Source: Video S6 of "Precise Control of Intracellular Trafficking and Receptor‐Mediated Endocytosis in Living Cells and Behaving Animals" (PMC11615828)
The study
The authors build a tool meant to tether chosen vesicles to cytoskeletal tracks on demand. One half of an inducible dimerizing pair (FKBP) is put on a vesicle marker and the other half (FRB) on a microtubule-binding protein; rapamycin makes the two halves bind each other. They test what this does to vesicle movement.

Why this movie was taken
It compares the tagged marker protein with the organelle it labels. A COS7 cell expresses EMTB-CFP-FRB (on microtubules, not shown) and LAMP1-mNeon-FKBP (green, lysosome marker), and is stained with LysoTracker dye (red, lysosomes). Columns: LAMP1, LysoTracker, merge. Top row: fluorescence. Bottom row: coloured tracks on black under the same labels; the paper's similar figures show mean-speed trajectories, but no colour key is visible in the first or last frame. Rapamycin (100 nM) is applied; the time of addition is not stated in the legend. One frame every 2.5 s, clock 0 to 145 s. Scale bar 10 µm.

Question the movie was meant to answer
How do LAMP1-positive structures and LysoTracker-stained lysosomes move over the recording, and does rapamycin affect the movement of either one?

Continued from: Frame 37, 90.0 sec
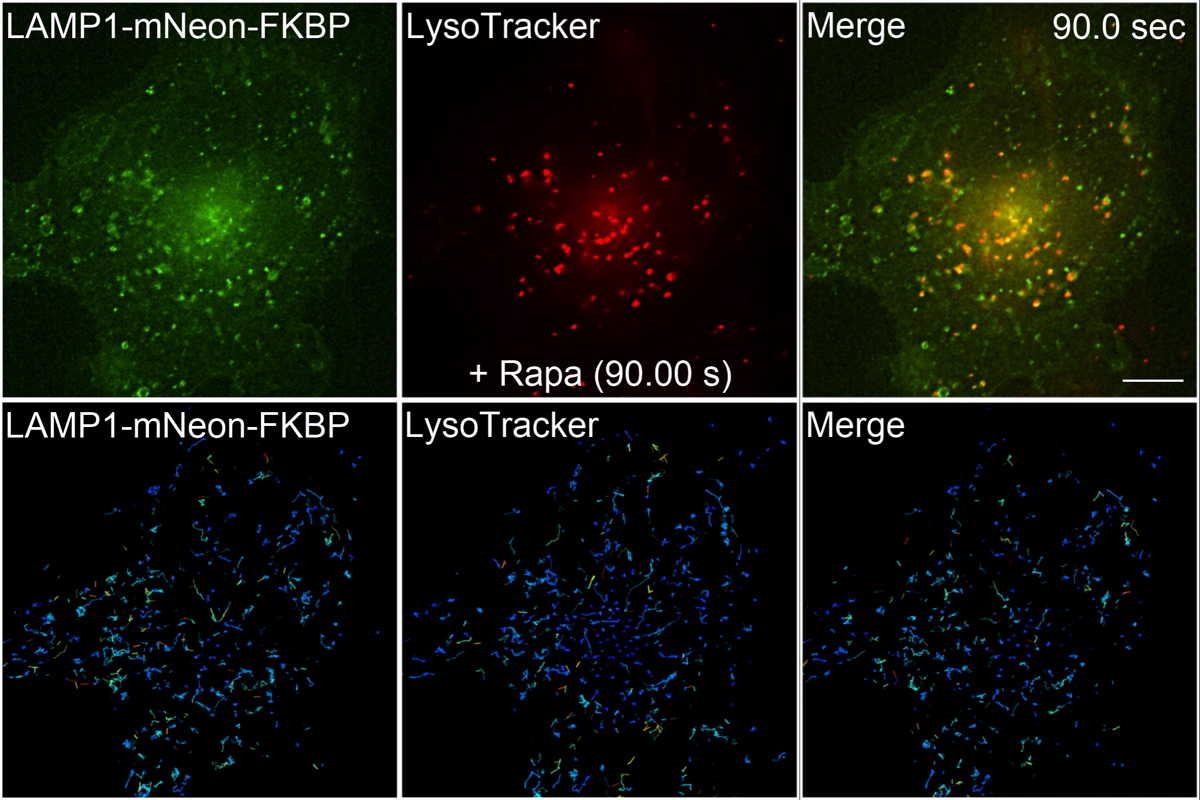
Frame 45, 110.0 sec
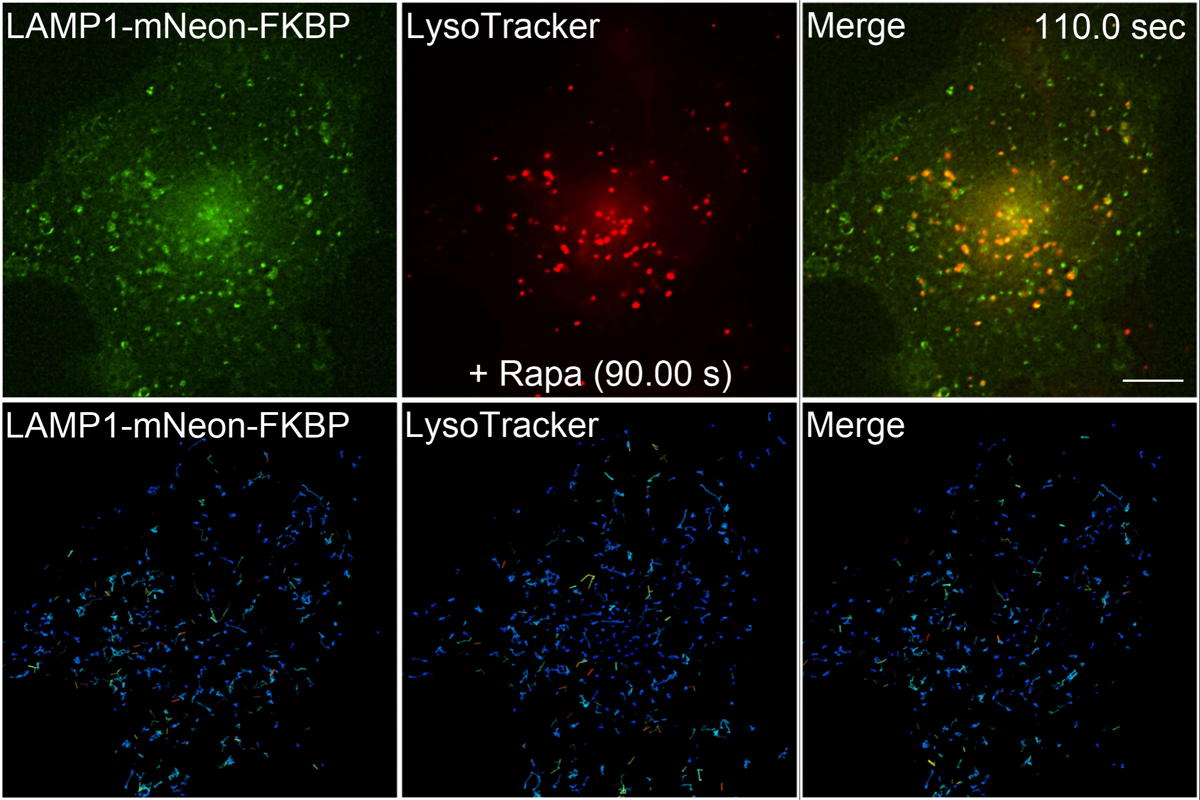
Rapamycin stops both LAMP1-bearing membranes and acidic lysosomes quickly. The tagged membranes reach a new, still state by about 95–100 s, and the acidic lysosomes follow within a few seconds. Typical LAMP1 steps fall from about 0.09 to 0.05 µm/s and LysoTracker steps from about 0.055 to 0.02 µm/s, near the limit of what can be measured. Brightness and sharpness stay steady, so defocus does not explain this. New path forms at about half the earlier rate; old paths fade over about a minute, so the gradual thinning of the track panels lags behind the arrest.

LAMP1 also rearranges within large membranes. The lower vacuole of a pair at the side of the cell turns from an even ring into a bright crescent by 97.5 s, and the broad outline near the upper edge breaks into short, bright strands that then hold still. Mobile LAMP1-FKBP is probably being captured where these membranes touch EMTB-bearing microtubules, although microtubules are not shown.

Arrest is incomplete. One weakly stained lysosome just above the centre moves some 2 µm between 95 and 100 s before fading from view after 102.5 s. It may carry too little LAMP1-FKBP to be held.

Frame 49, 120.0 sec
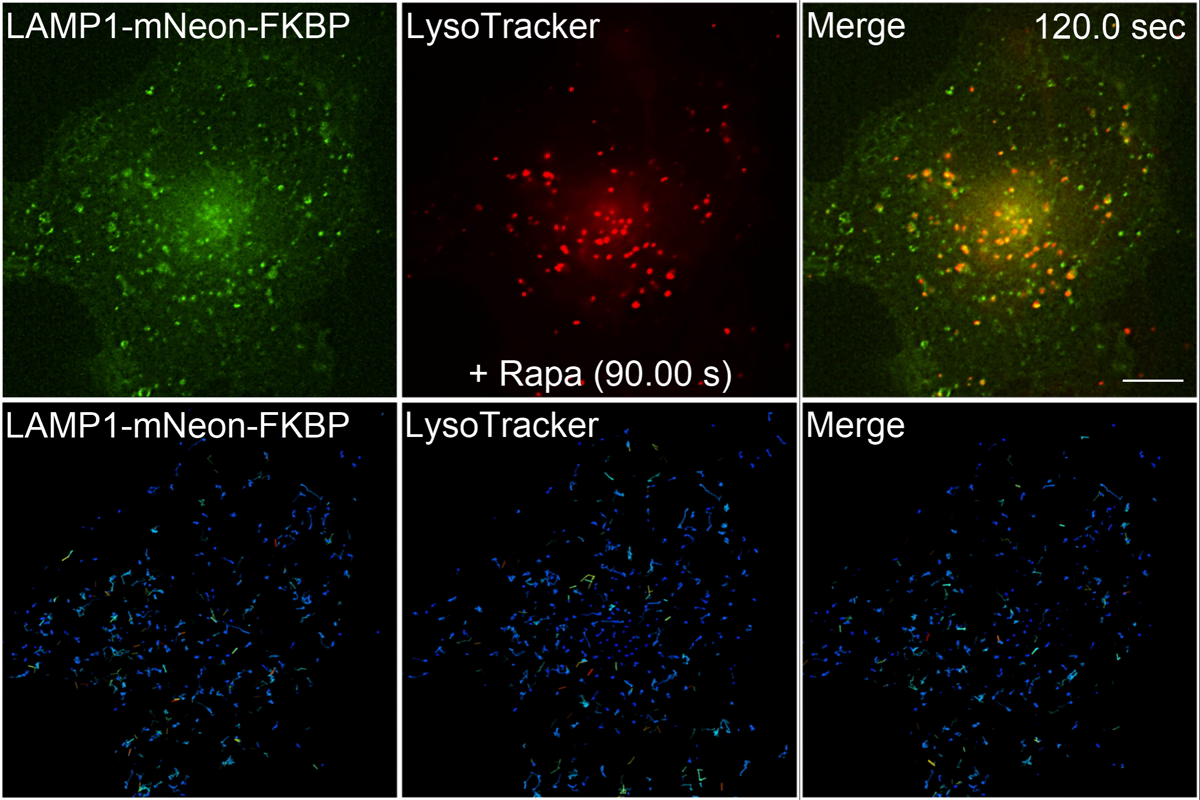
Most acidic lysosomes and LAMP1-bearing vacuoles remain held 20–30 s after rapamycin, consistent with FKBP–FRB links resisting the motors. The acidic lysosomes shift by a median of only about 0.1 µm in 10 s, including those just outside the centre and in the periphery that had moved freely before the drug, so the acidic organelle is held along with its tagged membrane. Few tracks lengthen in any panel. The loss of movement outside the centre matters most, because central lysosomes were already more confined before the drug.

Escape is rare. One weakly stained lysosome near the lower cell edge creeps about 1.7 µm, mostly along the edge, and another comes into view nearby. They may carry few links, or lie where few microtubules are within reach.

A short, faster LAMP1 path appears by 117.5 s near the upper cell edge without an obvious LysoTracker partner. It lies beside the bright, stationary LAMP1 strands there, so it is probably the tracker hopping between strands rather than a carrier escaping.

The LAMP1 crescent on the vacuole at the side of the cell also persists, as expected if the captured membrane protein stays bound.

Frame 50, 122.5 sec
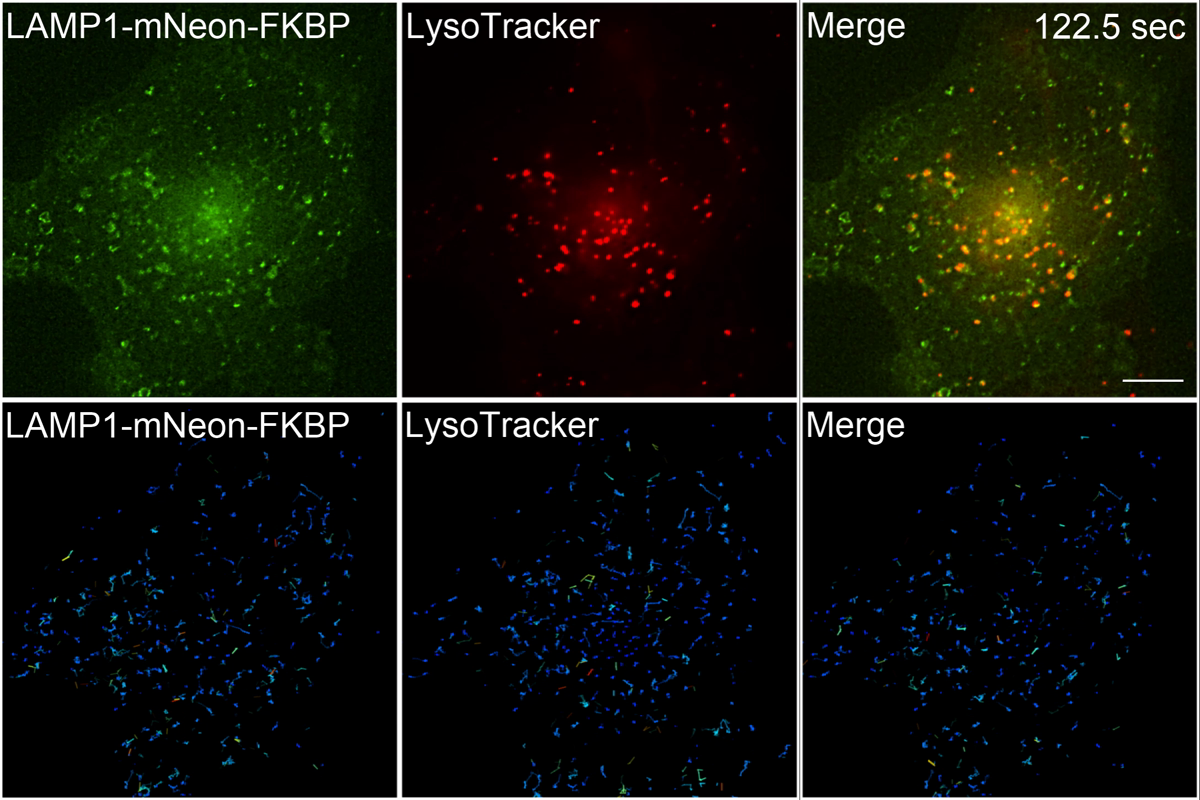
Lysosomes and LAMP1-bearing vacuoles stay held over this 2.5 s step, as expected if FKBP–FRB links still anchor them 32.5 s after rapamycin. The acidic lysosomes around the cell centre and the outlying ones shift by a median of less than 0.05 µm, and the tracks scarcely change beyond perhaps a short new LysoTracker segment just outside the centre. A run at about 1 µm/s would have carried an organelle 2–3 µm, and I see none in either population, so acidic organelle and tagged membrane still behave alike. This is stiller than ordinary pausing: even the quietest step before the drug left more small movement, in LAMP1 membranes especially. The local jiggling has been suppressed as well as the long runs.

The rapamycin caption has gone, which need not mean washout. A group of acidic lysosomes near the lower cell edge reappears almost exactly where it was before the caption covered it, so these organelles were held rather than newly delivered by kinesin.

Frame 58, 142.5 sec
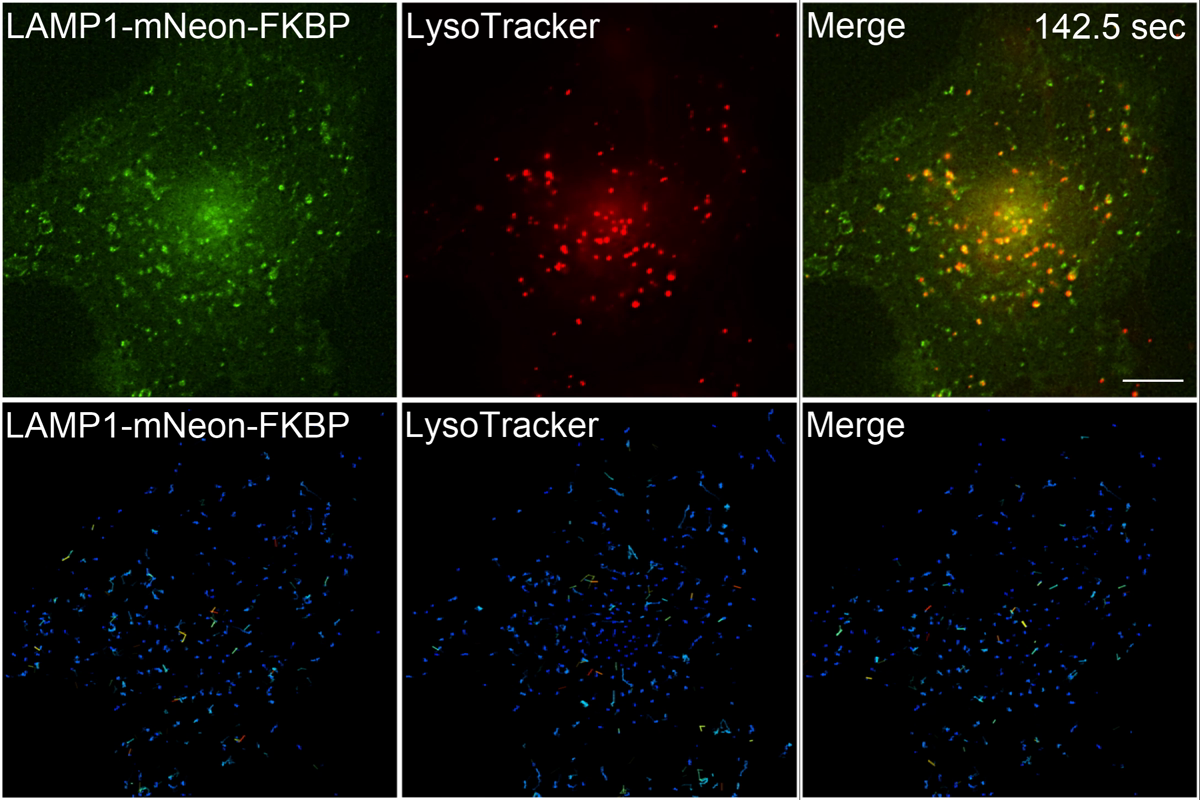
Lysosomes and LAMP1-bearing vacuoles remain held 52.5 s after rapamycin, consistent with FKBP–FRB links on microtubules continuing to resist the motors. Over this 20 s the acidic lysosomes shift by a median of about 0.14 µm, roughly a third of the shift over a similar window before the drug. Central lysosomes keep their arrangement, and so do those outside the centre, which had rearranged freely before. Tracks become sparser in all three panels as older paths fade and few new ones replace them, so the acidic organelle is held with its tagged membrane.

Arrest is not absolute. A weakly stained lysosome near the lower edge drifts nearly 2 µm, and isolated short, probably fast segments appear in all three track panels. None grows into a long path, so they are brief escapes or tracking switches between neighbours.

The vacuole at the side of the cell keeps its LAMP1 crescent and the strands near the upper edge stay in place, so the rearranged membrane protein is also held.

Focus and brightness remain steady, so lost signal does not explain the quieting. A companion recording of LAMP1-FKBP given DMSO instead shows no such arrest, which favours rapamycin as the cause.

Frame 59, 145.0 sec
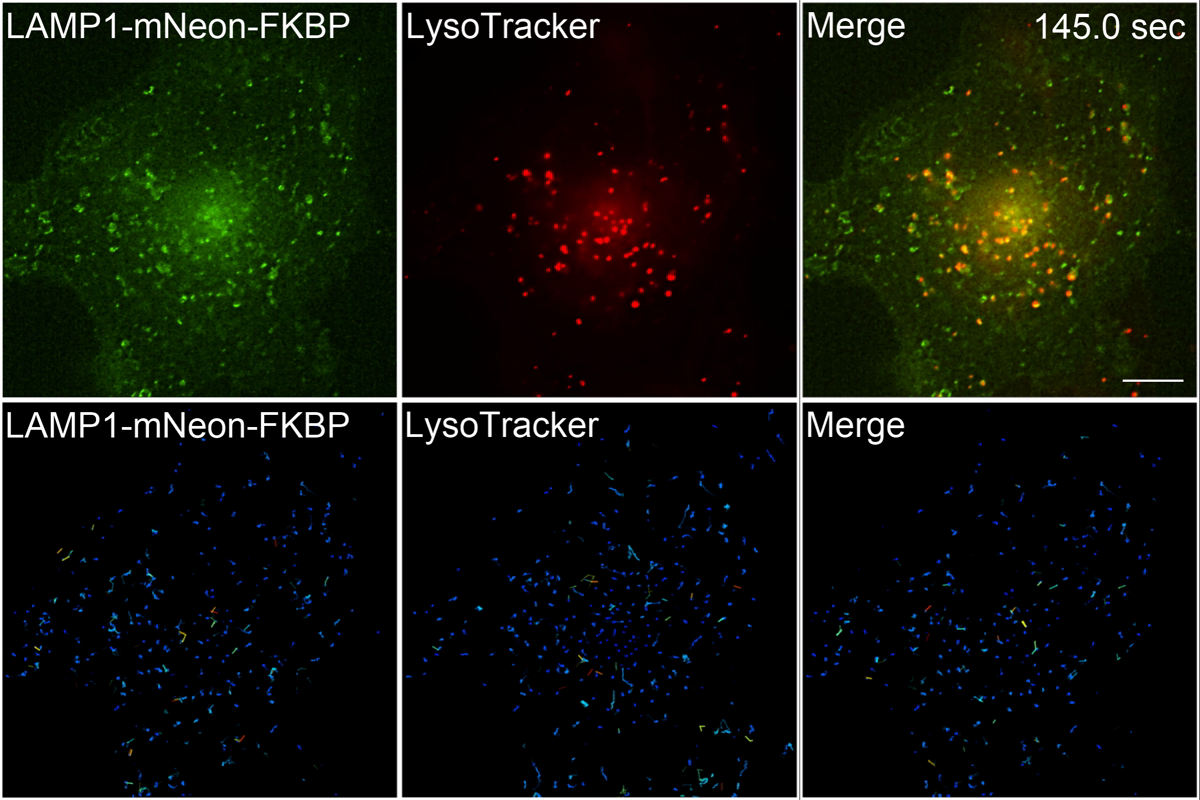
Lysosomes and LAMP1-bearing vacuoles stay held through the last step, 55 s after rapamycin, as FKBP–FRB anchoring predicts. The acidic lysosomes around the cell centre keep their arrangement. A weakly stained one near the lower edge moves about 1 µm and its brighter neighbour stretches slightly, so a little local movement remains. The few new track segments are short and match no clear run.

The bright LAMP1 strands inside the upper cell edge keep their pattern, without LysoTracker, and a fast LAMP1 path extends beside them. That path is probably a tracking switch along the strands rather than a motor escape. The strands fit LAMP1-FKBP lined up along microtubules beneath the membrane, but the microtubules are not shown.

Overall, both populations travel in runs and pauses at a steady pace before the drug, stop together within about 10 s of it, and stay stopped. This supports tethering of the whole acidic organelle by its tagged membrane protein. The companion DMSO recording lacks the arrest, although it is a different cell without LysoTracker.

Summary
Kinesins and dynein move lysosomes along microtubules in runs broken by pauses. Rapamycin should anchor LAMP1-FKBP membranes passively to EMTB-FRB on microtubules, opposing those motors. Until about 85 s, LAMP1-bearing membranes and acidic lysosomes moved at a steady pace. Central lysosomes were more confined, while others made occasional runs of several micrometres at about 1 µm/s or faster; one travelled from below the centre to the lower cell edge between about 30 and 57.5 s, with a pause midway. Motion fell abruptly around the rapamycin label at 90 s, beginning within a frame or two of it. LAMP1 membranes were still by about 95–100 s and acidic lysosomes within a few seconds more. At the same time LAMP1 gathered into a crescent on one vacuole and into strands on a broad membrane near the upper edge. Both populations then stayed held to 145 s, with rare small escapes. Co-arrest fits anchoring of the whole organelle, but the movie shows neither microtubules nor FKBP–FRB binding.

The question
Largely answered for this cell. Before rapamycin, both populations combined runs with confinement (0–85 s). Afterwards both became quiet together: acidic lysosomes shifted by a median of about 0.46 µm over 47.5–67.5 s but only 0.14 µm over 122.5–142.5 s, and LAMP1 steps fell to about half, near the measuring limit. The arrest is sharp rather than gradual; the track panels thin slowly because they hold about a minute of past motion. Brightness and focus were steady, and there was no gradual slowing beforehand. In a companion recording, LAMP1-FKBP given DMSO showed no arrest. Rapamycin therefore very probably restrains tagged membranes and acidic lysosomes alike, though not every organelle. Limits are that this is one cell, the DMSO cell lacks LysoTracker, and the quieting starts so close to the label that the exact time of addition is uncertain.

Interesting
1. LAMP1 redistributes as movement stops: from about 87.5–97.5 s an even vacuole ring becomes a crescent, and a broad outline breaks into stationary strands. I am confident of the change. LAMP1-FKBP sliding in the membrane and being captured where it touches microtubules would explain it, but vacuole deformation is possible. Imaging EMTB in the same cell, with photobleaching of the crescents, would test this.

2. Central lysosomes were confined before the drug while others ran. Perinuclear lysosomes are also less mobile in other cells (PMC12864862). Crowding, contacts with other organelles or balanced motors could explain this; I am confident of the pattern, not the cause. Tracking by distance from the centrosome, with dynein or kinesin inhibited, would test it.

3. LAMP1 and LysoTracker overlapped only partly, most near the centre and least in the periphery, and a weakly stained lysosome kept moving until about 100 s. Less acidic endosomes or carriers with little LAMP1-FKBP may escape the tether. I am fairly confident of the mismatch, though weak dye confuses it. Ratiometric pH imaging with measured LAMP1-FKBP per organelle would show whether each class tethers equally.

